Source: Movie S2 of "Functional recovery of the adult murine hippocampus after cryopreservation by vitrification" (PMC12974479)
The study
The authors load adult mouse (C57BL/6J) brain slices with cryoprotectant, cool them to cryogenic temperature, rewarm them, and test the state of the tissue afterwards. The cryoprotectant mixture, V3, contains dimethyl sulfoxide, ethylene glycol, formamide and polyvinylpyrrolidone.

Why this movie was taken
It is one of a series in which slices loaded with different V3 concentrations are watched while warming slowly or rapidly. Here one slice was loaded with 52% w/v V3, cooled, covered with isopentane at -160 °C and rewarmed slowly. It is a single stereomicroscope view, lit from behind, with no stain or fluorescent marker. Slices in the study are horizontal, 350 µm thick, contain the hippocampus, and lie on a polyester mesh; mesh size 74 µm. The authors read glossy, transparent tissue as glass-like (vitreous) and dull, opaque tissue as containing ice crystals. Frame interval, total duration and temperature during the movie are not stated.

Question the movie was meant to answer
At this V3 concentration, is there visible ice in the slice after cooling, and does the slice's appearance change during slow rewarming?

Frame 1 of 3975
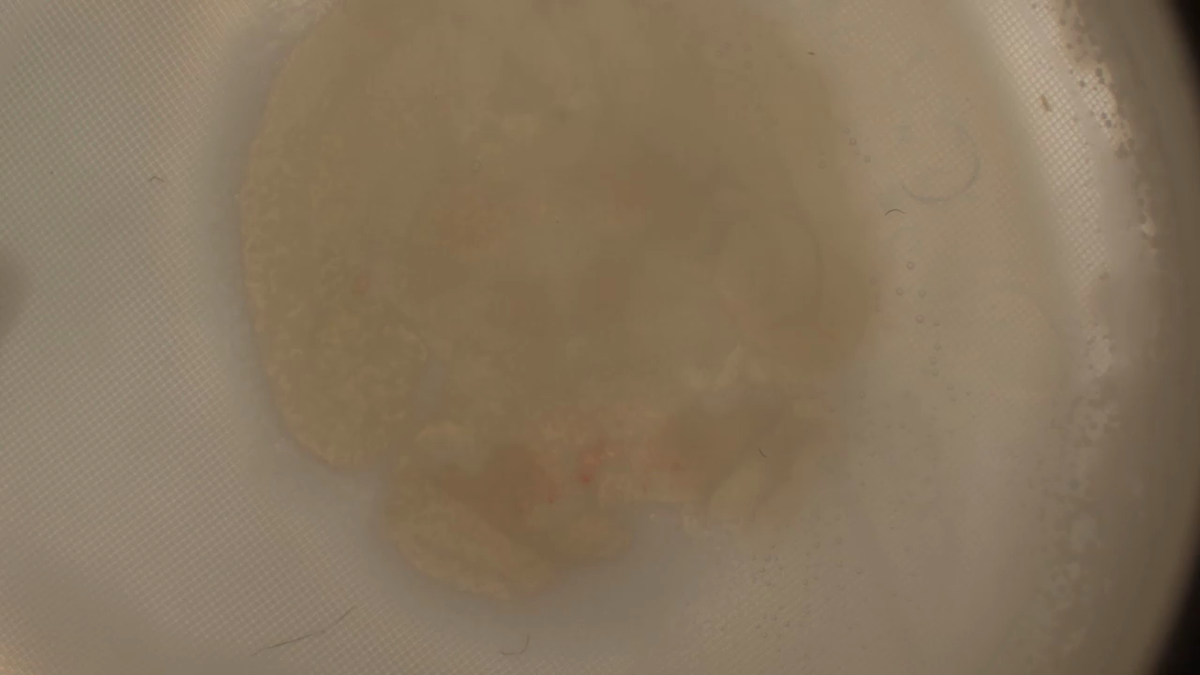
This is an adult mouse brain slice, 350 µm of neurons, glia, myelinated tracts and capillaries, whose cells are normally mostly water. Slow freezing of such tissue typically grows ice outside the cells first, which draws water out and concentrates salts, while crystals tear membranes and synaptic neuropil. V3 opposes this: dimethyl sulfoxide, ethylene glycol and formamide enter cells and tie up water, while polyvinylpyrrolidone, too large to cross membranes readily, thickens the extracellular solution. With enough solute, water should stop moving before it can crystallise, leaving a glass. Slow rewarming is the harder test, because nuclei formed unseen during cooling have time to grow once molecules regain mobility. At 52% V3, the question is whether that happens.

The slice probably already holds some ice. Lit from behind, ice scatters light away and darkens tissue, so the pale flecks through one hemisphere's cortex and the posterior lobes are more likely pockets that stayed clear within duller, finely crystallised tissue than crystals themselves. A 53% slice from the same study, reported as partly crystallised on cooling, shows the same mottling. In the opposite posterior lobe a thin dark curved line, probably the myelinated layer around the hippocampus, is resolved. Myelin normally looks dark in transmitted light [PMC8204277], so that lobe may be closer to glass. Haze softens the view and keeps this uncertain. Reddish spots are probably residual blood. Transparency reports the state of the water, not whether cells are alive.

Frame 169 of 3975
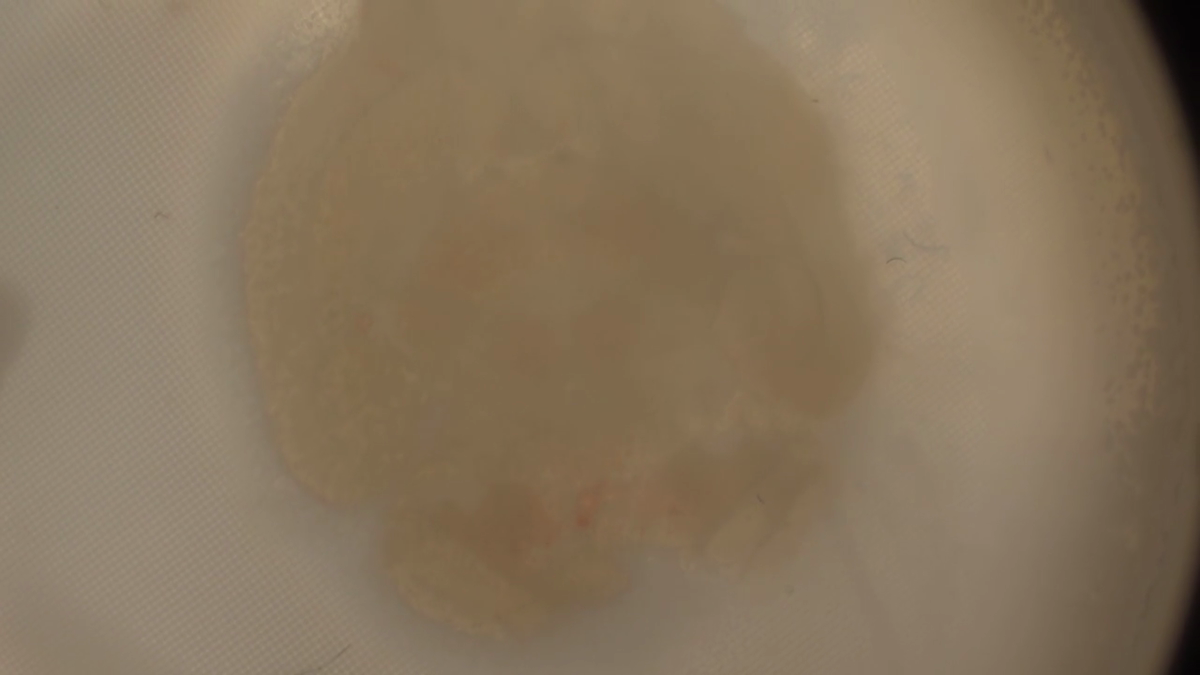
The slice shows no clear change in physical state over this interval. Its flecked cortex passes the same share of light, about 82-83% of the bare field beside it, from start to end, and no lightening or darkening front crosses it. The slice and nearby debris shift together, so this is movement of the sample or view, not swelling or shrinkage. The flecks lose over a quarter of their contrast, but the mesh beside them loses as much as the surrounding liquid changes and small bubbles disappear, so this is not evidence that the flecks themselves crystallised or melted. The dark curved line in the opposite posterior lobe stays visible.

This probably means water in any glassy part of the neuropil is still too cold and viscous to rearrange visibly. With light from behind, later growth of ice should darken the tissue and erase clear pockets, whereas melting should lighten it. The mesh is not resolved through the tissue, which fits fine ice but also the haze.

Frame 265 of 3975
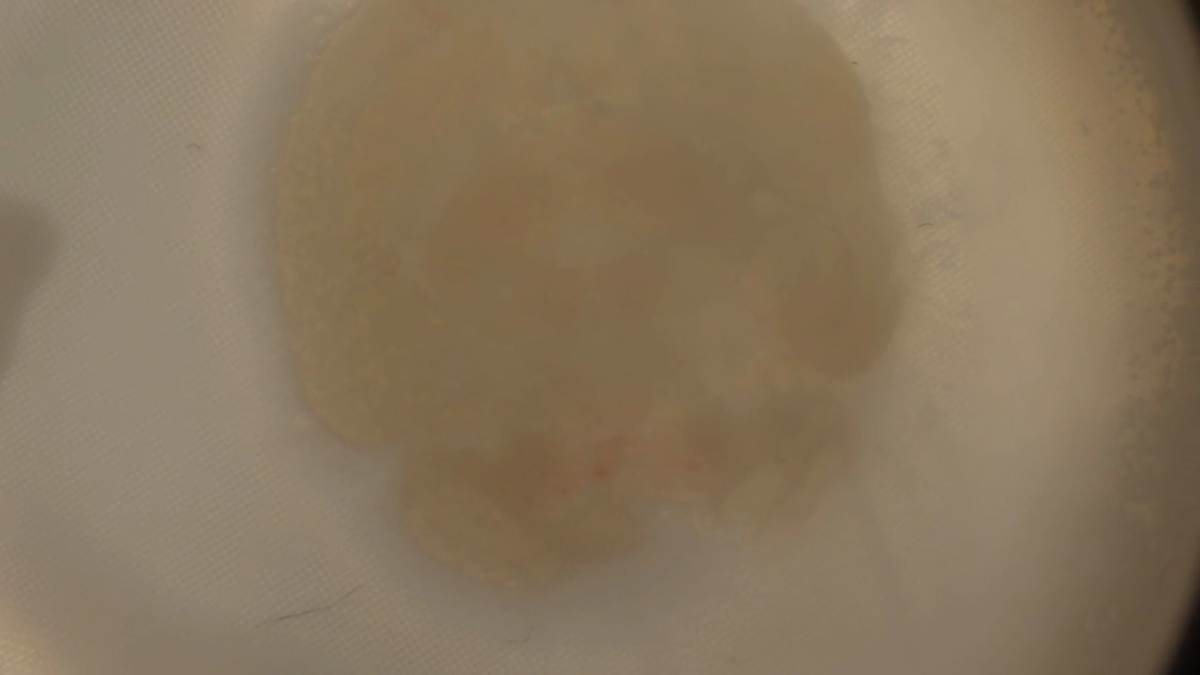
The slice again shows no clear change of physical state. Its flecked cortex still passes about 82% as much light as the field beside it, without the darkening that new ice would cause in a backlit view or the lightening expected of melting. The tissue keeps its outline as slice and fibres shift together late in the interval, so this is displacement, not cells taking up or losing water. A pale inner region and the denser lobe beside it look slightly more distinct after that shift, but the mesh outside the tissue also sharpens and blurs, so optics probably explain much of this.

The pale flecks persist along the same margin and move with the slice, so they belong to the tissue or its surface; pockets that stayed clear during cooling, or fixed texture, both remain possible. The dark hippocampal line in the opposite lobe can still be traced, so the grey matter around it has not become the stronger scatterer. The water is probably still too viscous to rearrange, or any ice formed during cooling is stable at this temperature, which the movie does not report.

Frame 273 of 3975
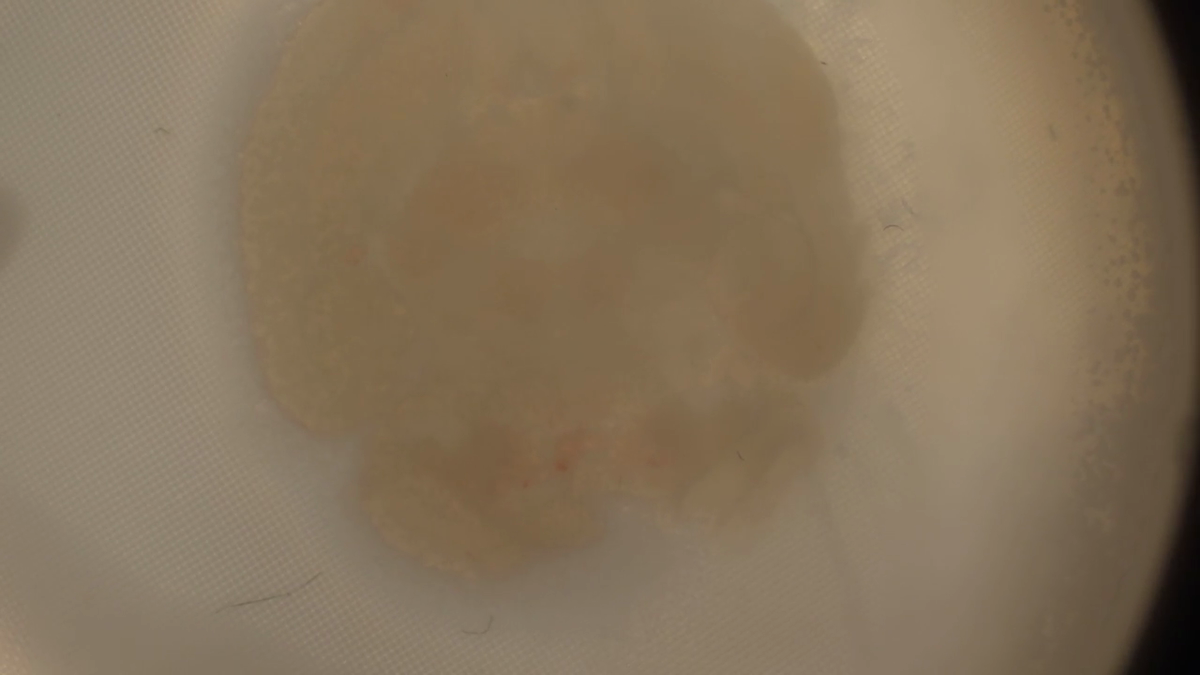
The slice did not visibly change physical state over these eight frames. Its tissue, the fibres, the mesh and the speckled rim of the holder all move together by a similar amount, so the whole sample or the view was displaced. The slice keeps its outline, including the notch in its ragged edge, which gives no sign of swelling, shrinkage or cracking.

The neuropil remains dull and tan, with the same pale inner region, denser lobe and reddish spots. No whitening front appears and no region clears. The mesh and fibres outside the tissue look crisper too, so the slightly sharper tissue texture is better explained by focus or the overlying liquid than by ice growing or melting.

So short an interval says little about stability during warming. The dullness still fits either finely dispersed ice formed during cooling or light scattering by the tissue itself, and nothing here separates them.

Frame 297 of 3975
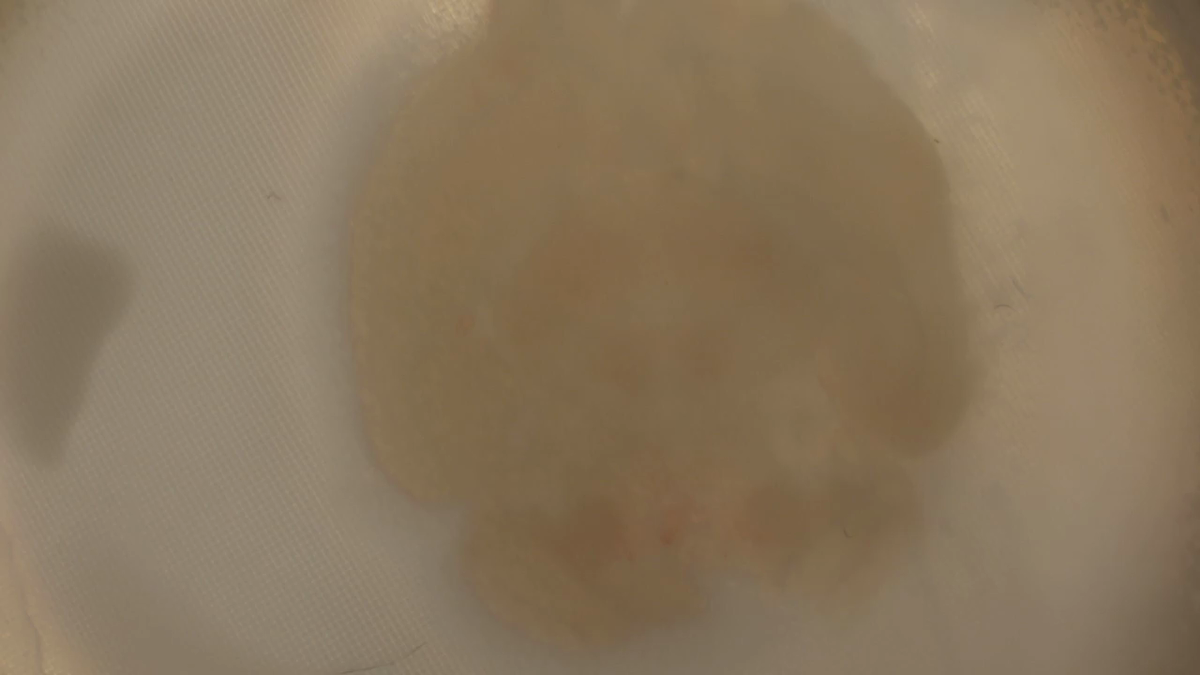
The slice still shows no convincing change in the physical state of its water. Its tissue, the notch in its ragged edge and the nearby fibres shift together, most of the way in one late step, and the outline is preserved, so nothing suggests swelling, shrinkage or cracking.

One detail does change: the pale flecks along the margin, visible before that step, are much fainter after it, while a rounded pale area beside the denser lobe stands out more. If the flecks are pockets of tissue that escaped ice during cooling, late crystallisation would erase them. However, the mesh is smeared at the same step, so movement blur can account for the fading, and the cortex around them passes the same share of light as before. The loss needs to last in a still, sharp view before it says anything about ice.

With neither a darkening front nor sustained clearing, there is still no visible sign of ice growing or melting. Finely dispersed ice already present remains possible.

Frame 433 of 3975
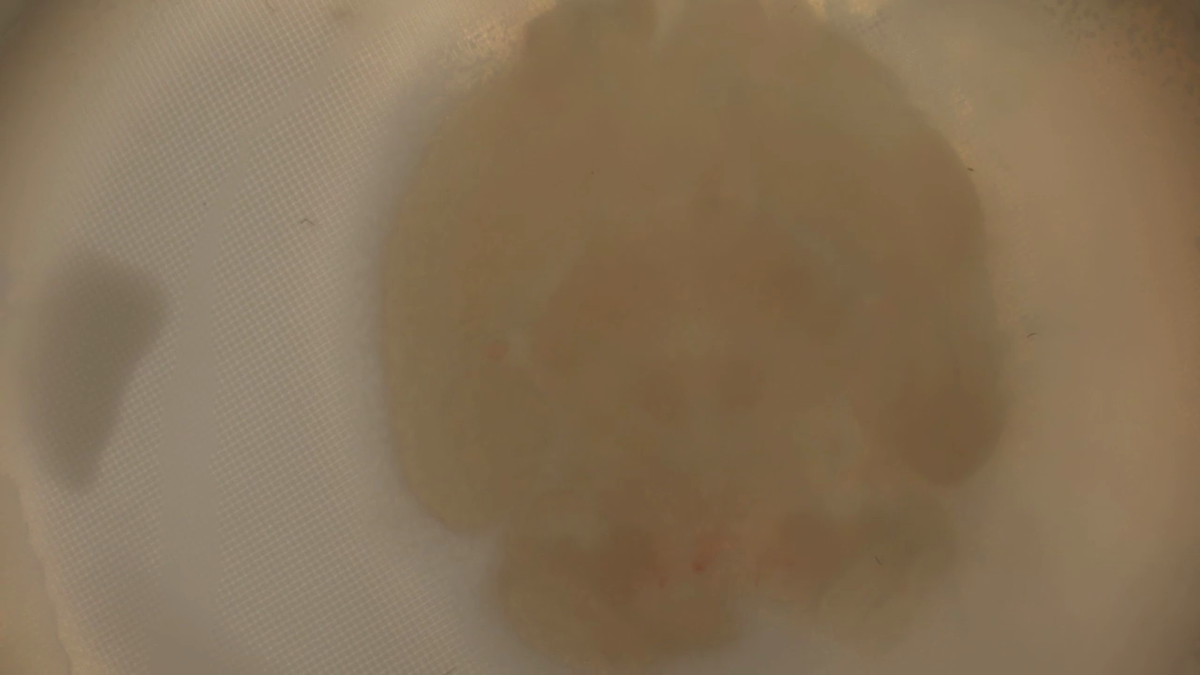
The tissue is beginning to darken, the first sign in this movie that ice is growing in it during warming. Once the slice has come to rest, its flecked cortex falls from about 81% to 77% of the light passed by the bare field, and the striatal region falls further, although the mesh outside that hemisphere is as sharp as at any time so far and its field does not dim. A veil or defocus over the sample should soften the mesh, so a change inside the neuropil is the better explanation.

The pale flecks reappear after the move and then fade steadily in this sharp view, losing about a quarter of their contrast. That is what pockets of glass would do if their water regained enough mobility to crystallise and match the duller tissue around them. In the opposite posterior lobe the tip also darkens and the dark hippocampal line is fainter than at the start, though the field on that side dims too, so the evidence there is weaker.

The outline is unchanged, with no visible swelling, shrinkage or cracking. No individual crystals are resolved, so crystallisation is inferred from lost transmission.

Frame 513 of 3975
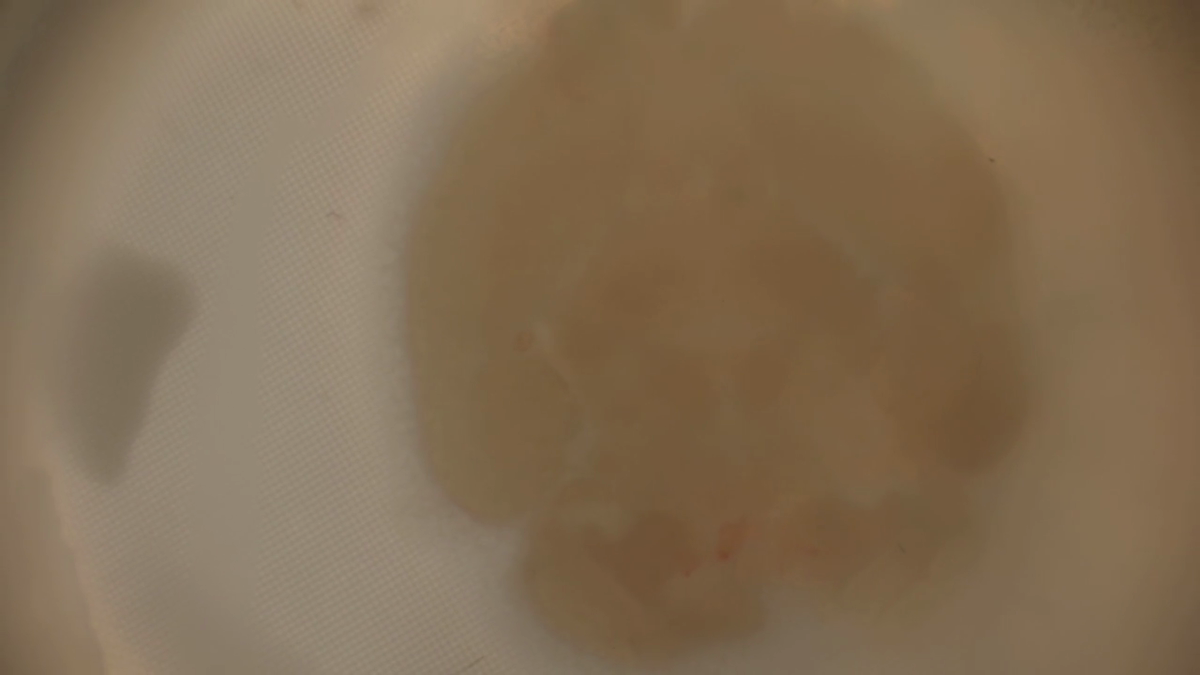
The slice continues to darken, probably because ice is still growing through its neuropil. Cortex and hippocampus on the first side lose a further 3 percentage points or so of transmitted light, and the striatal region more, while the bare field beside them becomes slightly brighter, so dimmer lighting is not the cause. The loss is gradual and occurs in every region measured, as many small crystals would produce, rather than as one front crossing the tissue. The pale flecks along the margin are now almost gone.

Internal anatomy is becoming easier to see at the same time. A thin pale curved line on one side of the inner tissue strengthens and persists, and pale gaps appear where the ragged posterior part, probably cerebellum, meets the rest of the brain. These are probably clefts or tracts that darken less than the grey matter around them, not ice fronts.

The mesh softens over this interval, so optics are changing too, but blur alone would not lower the mean light through the tissue. The back-and-forth movement is shared with the nearby fibre. The slice is losing transmission, not clearing, which argues against melting.

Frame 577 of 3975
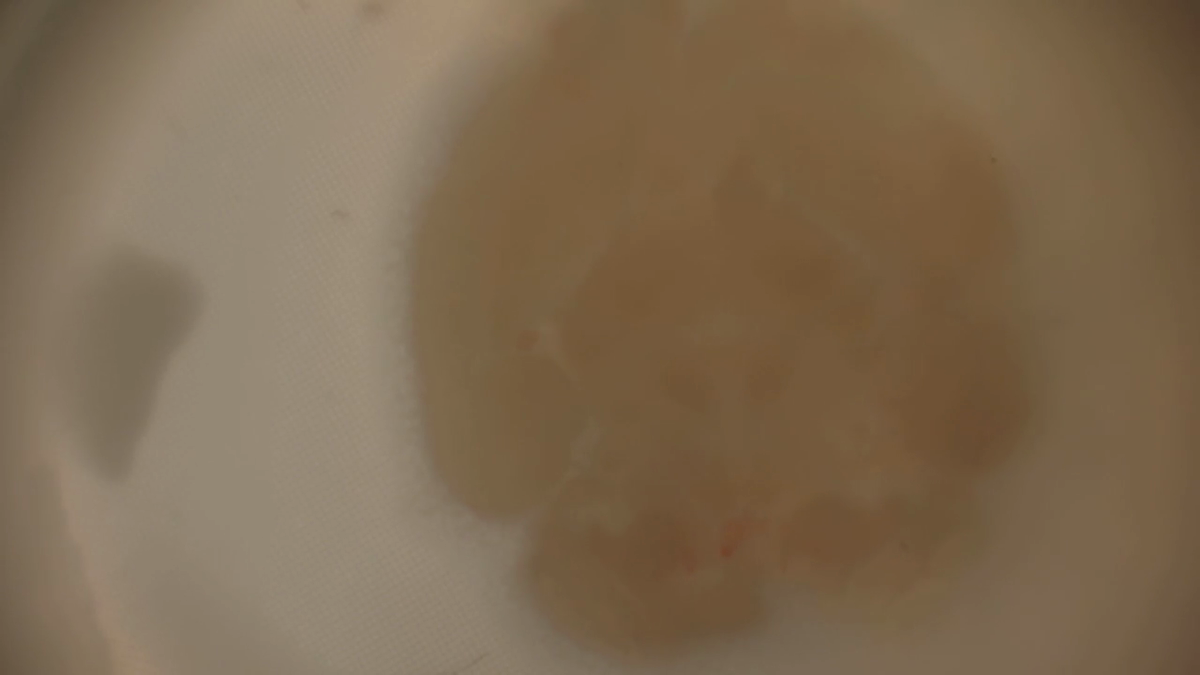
The neuropil is still losing transmitted light, as expected if ice continues to grow, and this helps reveal the anatomy. Cortex, hippocampus and thalamus each darken by a few per cent while the field beside the first hemisphere stays as bright, so the change is in or directly over the slice. No front crosses it.

Pale arcs now flank the inner tissue on both sides of the midline, and a darker patch and a pale streak appear along the midline. This rough symmetry marks them as brain structure, probably borders around the hippocampus and thalamus, rather than randomly nucleated crystals. In normal backlit brain myelin looks dark, so a pale arc is either a ventricle or cleft passing more light, or a tract that now scatters less than the iced grey matter on either side. The second reading would fit water-rich neuropil holding more ice than myelin.

The mesh has blurred compared with the last interval, so liquid or focus above the sample is changing too; that can soften structure but would not darken tissue against its field. The rounded pale area beside the denser lobe fades into its surroundings, as a last clear region would if it crystallised. The outline shows no visible swelling or shrinkage.

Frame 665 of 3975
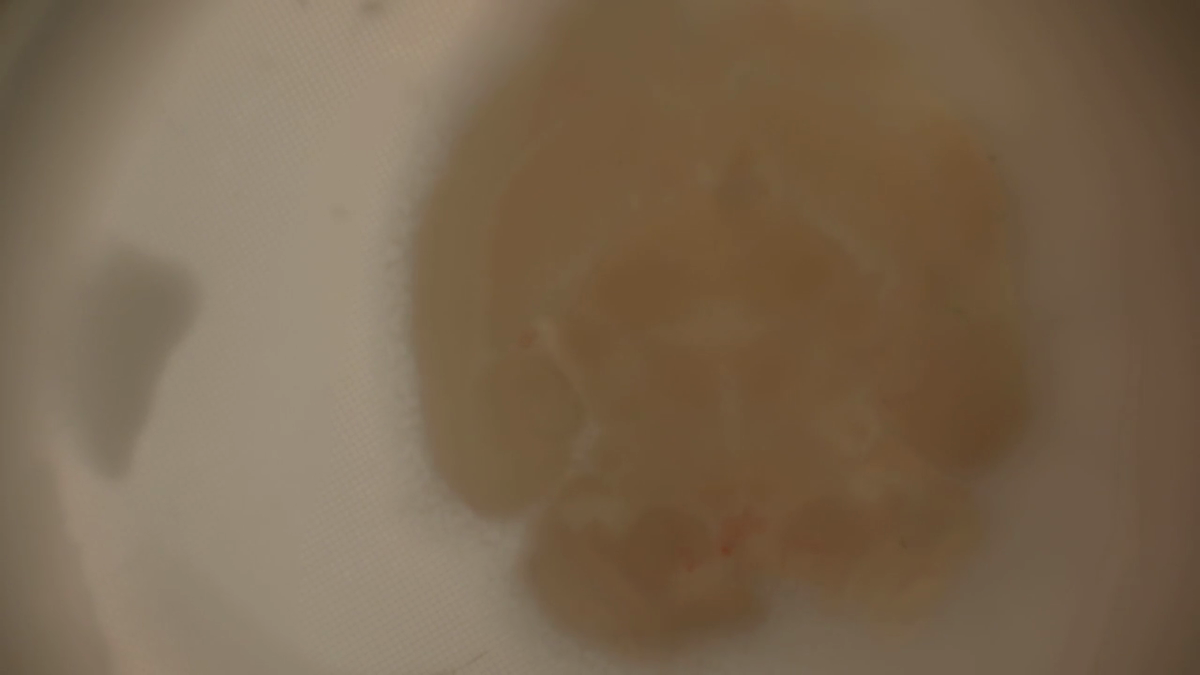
The slice goes on darkening, probably as ice fills more of its neuropil, and its anatomy emerges on both sides of the midline. On the first side the cortex drops from about 73% to 69% of the field's light while that field brightens slightly, so the tissue is scattering more light, not less.

The pale lines flanking the inner tissue lengthen and strengthen gradually, a matching pale curved feature appears on the opposite posterior side, and the posterior lobes, probably cerebellum, separate more clearly around the reddish, probably blood-filled, spots. This bilateral pattern fits ventricular clefts and tract borders that darken less than grey matter, not ice spreading from a few nucleation sites. Around the first hippocampus the border has become slightly paler than the tissue beside it, the reverse of normal myelin contrast.

The field beside the denser lobe loses light and a nearby fibre fades, so the second side is also being shaded or veiled and its darkening cannot all be put down to ice. The mesh by the first hemisphere is no sharper than before, so clearing liquid does not explain the emerging anatomy there. The outline is unchanged.

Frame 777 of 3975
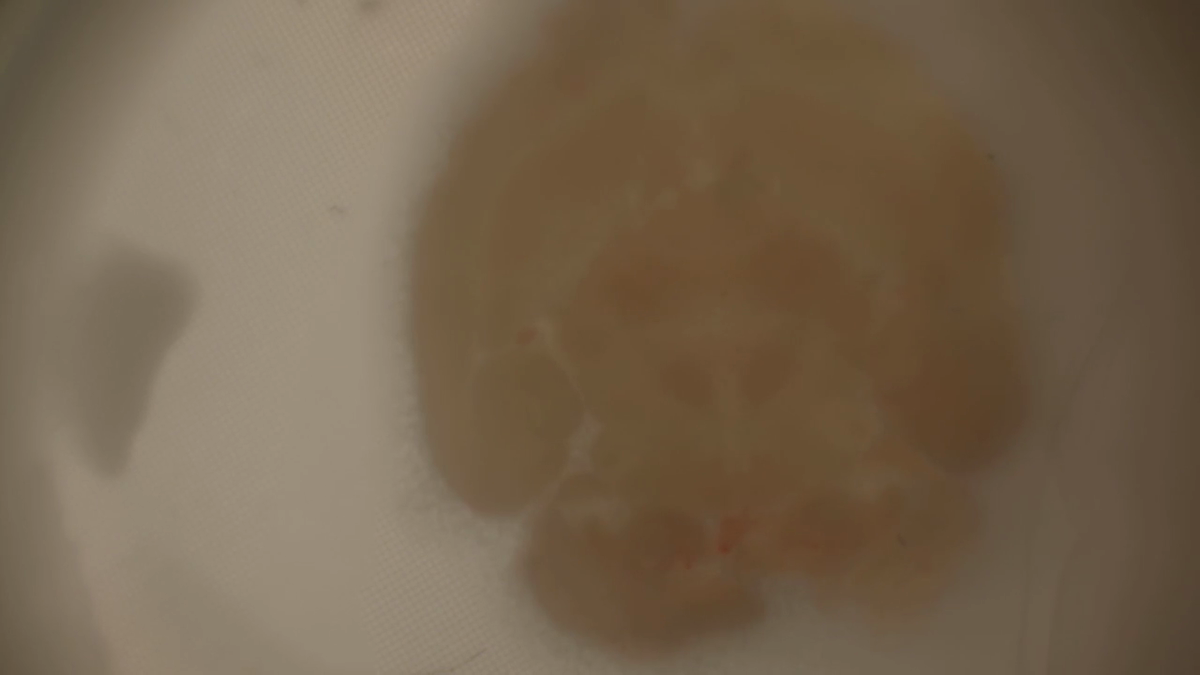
The neuropil darkens further, though more slowly than before, so ice growth is probably nearing its limit. The cortex on the first side falls from about 69% to 65% of the field's light and the thalamic region falls similarly, while the bare field and the mesh beside that hemisphere hardly change. With the slice almost still and the optics steady there, a rise in scattering inside the tissue is the best explanation.

Two darker patches emerge gradually on either side of a pale midline streak, and late in the interval a pale arc and anterior pale spots join them. The patches are probably paired nuclei or densely packed tissue of the thalamus or brainstem; the arcs and streak are clefts or tracts left paler as grey matter around them darkens. Such paired, fixed features show anatomy, with ice acting as the contrast agent, and no front spreads from them.

A small fibre beside the slice sharpens, so some clearing of liquid or vapour may contribute near it. The tissue keeps its outline, without visible swelling, shrinkage or cracking, and nothing in it lightens as melting would require.

